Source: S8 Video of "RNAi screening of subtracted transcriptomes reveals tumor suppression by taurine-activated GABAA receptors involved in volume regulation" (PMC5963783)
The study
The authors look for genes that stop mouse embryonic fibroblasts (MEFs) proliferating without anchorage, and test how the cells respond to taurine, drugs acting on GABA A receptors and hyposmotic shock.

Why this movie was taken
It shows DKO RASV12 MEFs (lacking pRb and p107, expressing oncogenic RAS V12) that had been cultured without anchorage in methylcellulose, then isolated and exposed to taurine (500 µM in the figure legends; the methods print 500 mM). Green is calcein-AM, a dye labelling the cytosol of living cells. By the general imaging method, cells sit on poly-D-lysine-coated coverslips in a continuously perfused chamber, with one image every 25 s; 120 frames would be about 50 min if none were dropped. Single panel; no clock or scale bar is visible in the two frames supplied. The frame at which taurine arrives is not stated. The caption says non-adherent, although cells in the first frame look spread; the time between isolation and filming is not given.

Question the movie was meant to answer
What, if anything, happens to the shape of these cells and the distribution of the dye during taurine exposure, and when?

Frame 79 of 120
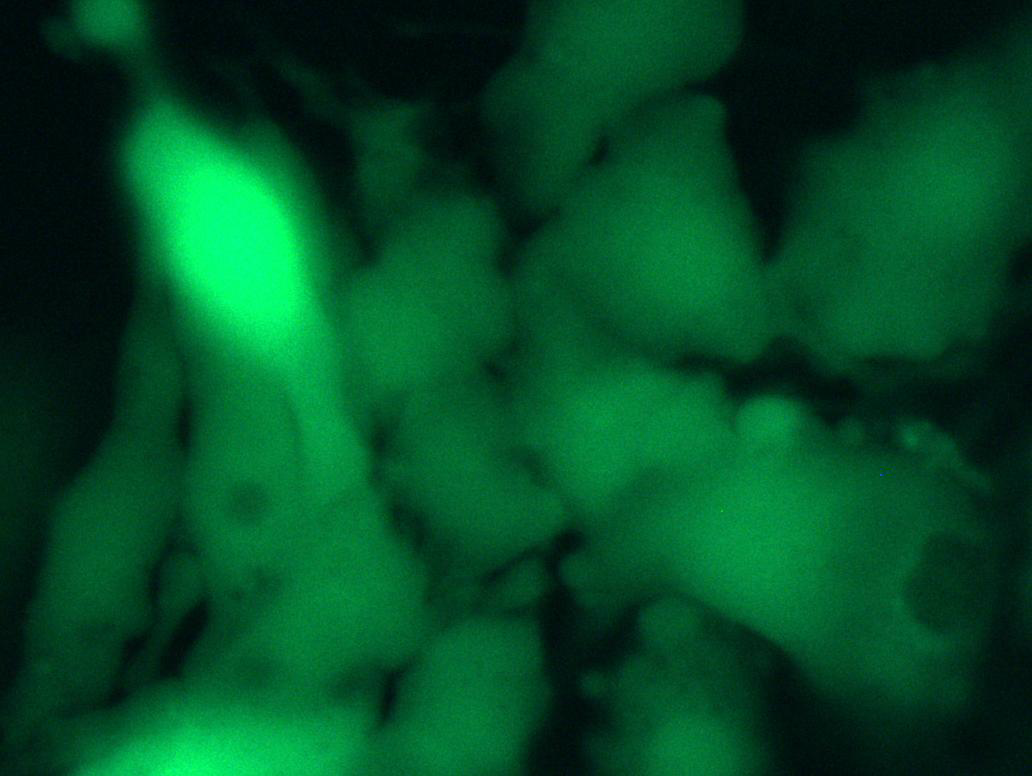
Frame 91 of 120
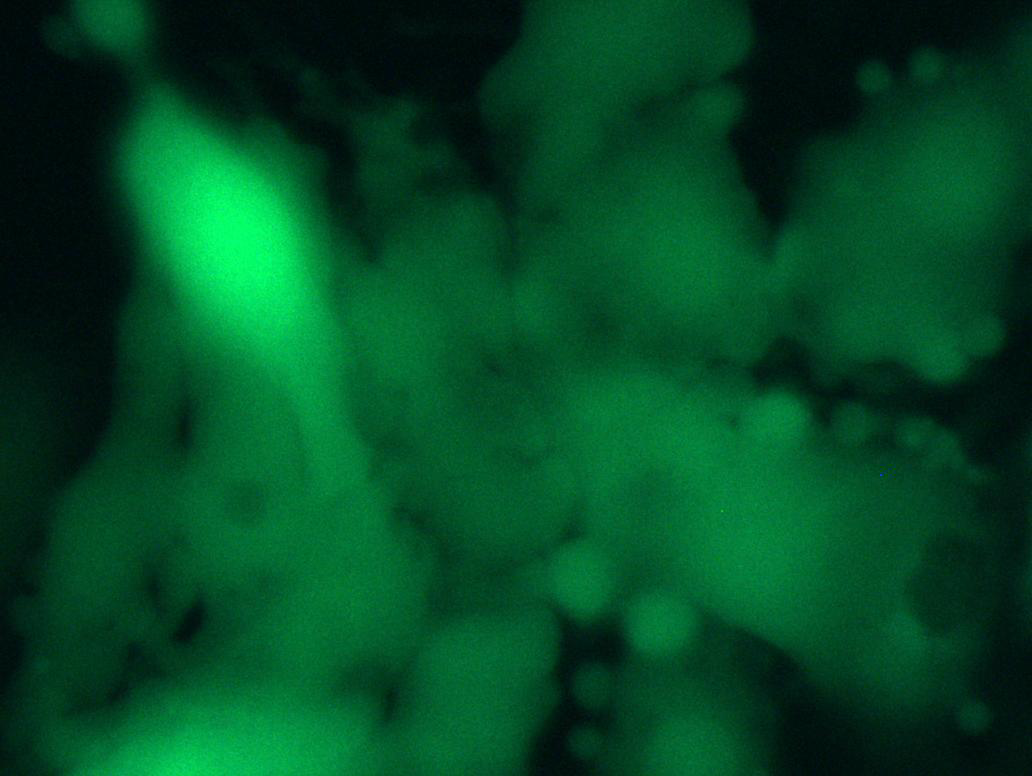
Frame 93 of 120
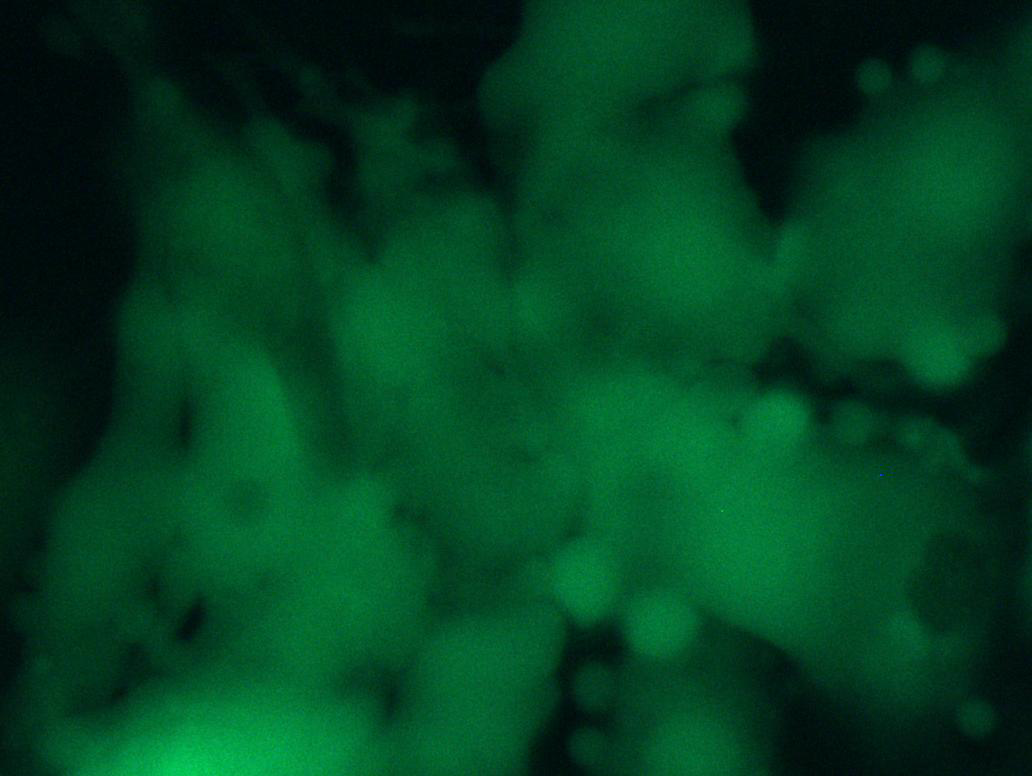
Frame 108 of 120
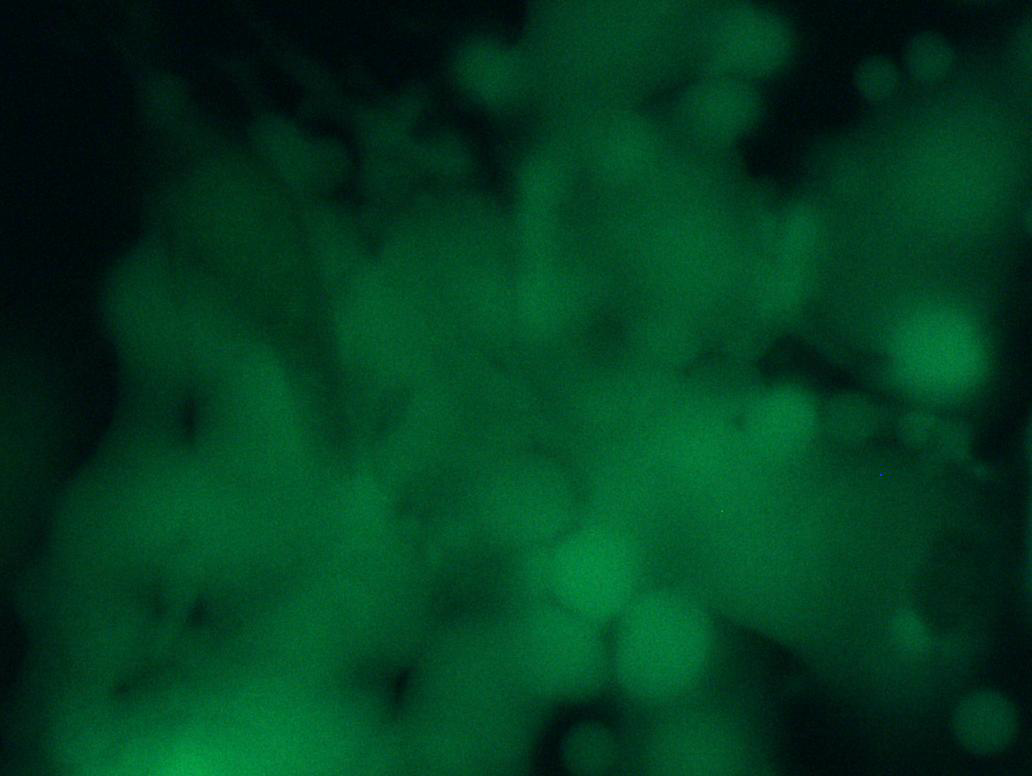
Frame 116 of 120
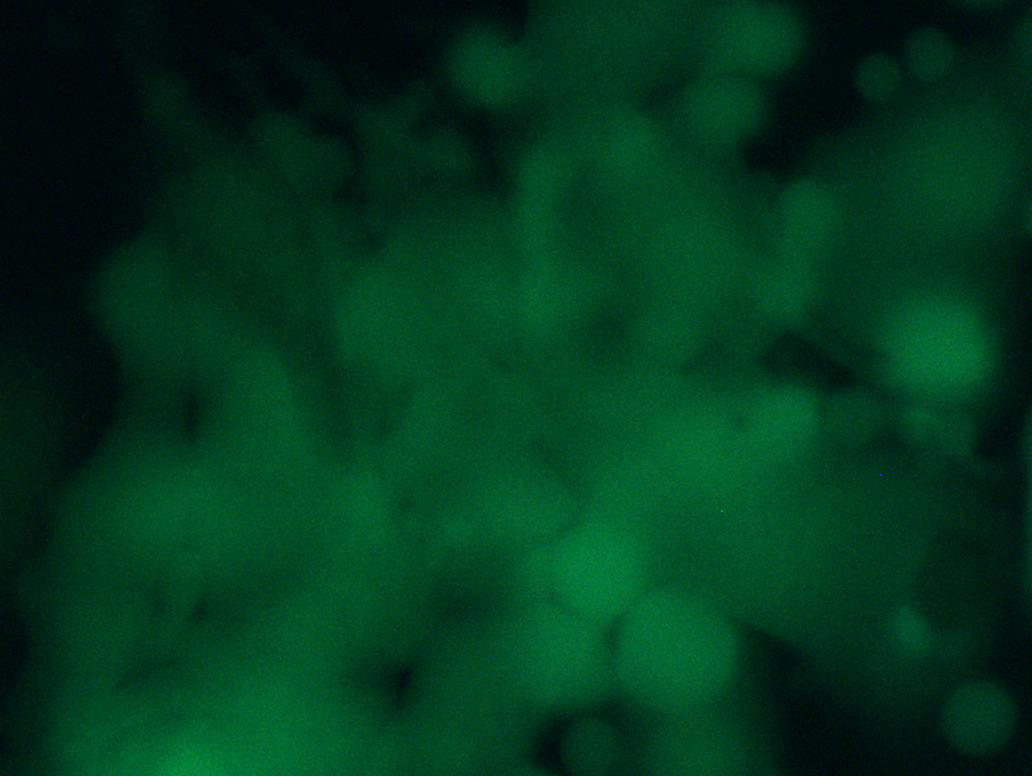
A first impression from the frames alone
Smooth calcein-filled blebs inflate for many minutes without visible retraction and end up covering almost all cells. Frames: spheres appear on the large cell, the cell below it, the right-hand spread cell and then the upper cells. Those that can be tracked enlarge or hold size, and none clearly retracts. After frame 117 dozens have crisp edges and even dye. Known: contractile blebs normally retract within a minute or two as cortex reassembles. Inference: sustained pressure, a cortex that does not rebuild, or both, while most membranes stay sealed. The focus change revealed the upper blebs, so their start time is unknown. Taurine is a plausible trigger, but its arrival is undated and the movie has no control.

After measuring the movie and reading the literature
Growing blebs do not retract; some cells empty
Late in the taurine movie, eight of nine tracked dye-filled bubbles grew steadily and none visibly shrank back; the paper already reports such bubbles, but not that two of nine measured cells also lost most of their dye, as if their membranes had failed.

What could not be tested comes first: there is no vehicle film, no volume or cortex marker, no death dye, and taurine's arrival is undated. So cause and mechanism are inference.

What is seen is solid. Late in this film, spread mouse fibroblasts acquire smooth dye-filled spheres. Eight of nine that could be tracked enlarge from frame 84 to 116, at 0.3-1.1 pixels of radius per frame; the ninth stays flat within fitting error, and none visibly retracts. Contractile blebs normally shrink back as the cortex reforms (established knowledge). Frame 117 is a refocus, with no lateral shift, so the upper blebs, about 45-50 spheres by eye, cannot be dated or assigned to cells; automatic counts failed. One margin bulge precedes frame 77.

The reader's view that most membranes stay sealed holds only in part. Of nine cell bodies measured, two lost dye strongly: the brightest within one frame (184 to 70, frames 92-93) and one cut by the image edge over twenty frames. Others fade gradually, which may be bleaching, dilution or leakage.

Other films point the same way. In the muscimol film S9, three of five measured cells empty, at least two leaving ghosts. In S2, four of four bodies fall to 23-36% after blebs appear near frame 97, though the background dims too. In S1, two of three bodies and one of two blebs lose dye before the dim last frame. The two non-responding films show neither, which argues against light damage alone, although S6 is dimmer.

The best reading is swelling-type blebbing without retraction, with membrane failure in a minority of cells. Against it, the projected footprint first fell and only later rose, so body swelling is not shown. The authors' benign volume seclusion remains possible.

The paper already reports these protrusions, calls them bleb-like and voluminous, and plots about 85% of cells responding. The passages I read do not mention persistence, growth rate or dye loss. Growing, unretracted blebs tied to ion entry and swelling are known in silver-treated glioma cells. The finding is therefore largely in the source paper and of a known kind; what remains is a caution that some responding cells may be injured. Separately, Fig 4B, captioned as taurine and S2, shows the field of the file labelled S1, hyposmotic, so one label is wrong.

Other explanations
1. Regulated volume seclusion through GABA-A channels in cells that stay healthy (authors' view), about 0.25. For: Fig 5A antagonists, Fig 5E genotype, 7 of 9 measured S8 cells without clear emptying. Against: emptied cells in S8, S9, S1 and dye loss in S2.
2. Illumination damage or general decline in the chamber, about 0.12 alone, possible as contributor. For: late onset (about frame 78 here, 97 in S2), no vehicle film, brightest S8 cell empties. Against: S10 is as bright and as long without comparable blebs; S6 too, but it is dimmer, so dose is not matched.
3. Apoptotic blebbing, about 0.04: large smooth spheres without evident fragmentation; no marker.
4. Ordinary contractile blebbing, about 0.02: no expansion-retraction cycles in the tracked spheres at 25 s sampling.
5. Focus artefact, about 0.02 for existence: marginal blebs grow before the refocus; focus does affect apparent number and some radii.

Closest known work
Nearest opened outside paper: PMC6733836 (passages). Same: large blebs that keep growing and do not retract, tied to ion entry and swelling; it also cites continuously growing necrotic blebs in HeLa after peroxide. Differs: silver, U251 cells, cation current. Source paper PMC5963783 (opened): same movie and blebs, scored as responders; differs in reading and omits persistence and dye loss. PMC3217904 (passages opened): oncotic pores after serum withdrawal in HeLa, no such blebs. Abstracts only: PMC3513597 (oncosis, blebbing, rupture), PMC4632591 and PMC7817837 (normal retraction by cortex). Left as new: only the note that some cells in the paper's response films lose dye.

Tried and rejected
Hough and LoG bleb counts: not specific, not used. Whole-field intensity: steps at frames 21, 48, 64 and 93 without lateral shift; only 93 coincides with a cell emptying, the others look like focus or lamp steps. Footprint and texture as swelling measures: inconclusive, footprint fell first. Vertical drift of about 10 px in frames 1-20 precedes blebbing. S9 has 14 exact duplicate frames and many refocus jumps, so its timing is not used; its drops at frame 115, and the last frame of S1 where background also dims, are not counted as dye loss. Searches on phototoxic blebs gave nothing matching; on GABA-A, taurine and fibroblast volume the only direct match was the source paper. S3, S4, S5 and S7 were not opened (limit of five); the call limit allows no further test.

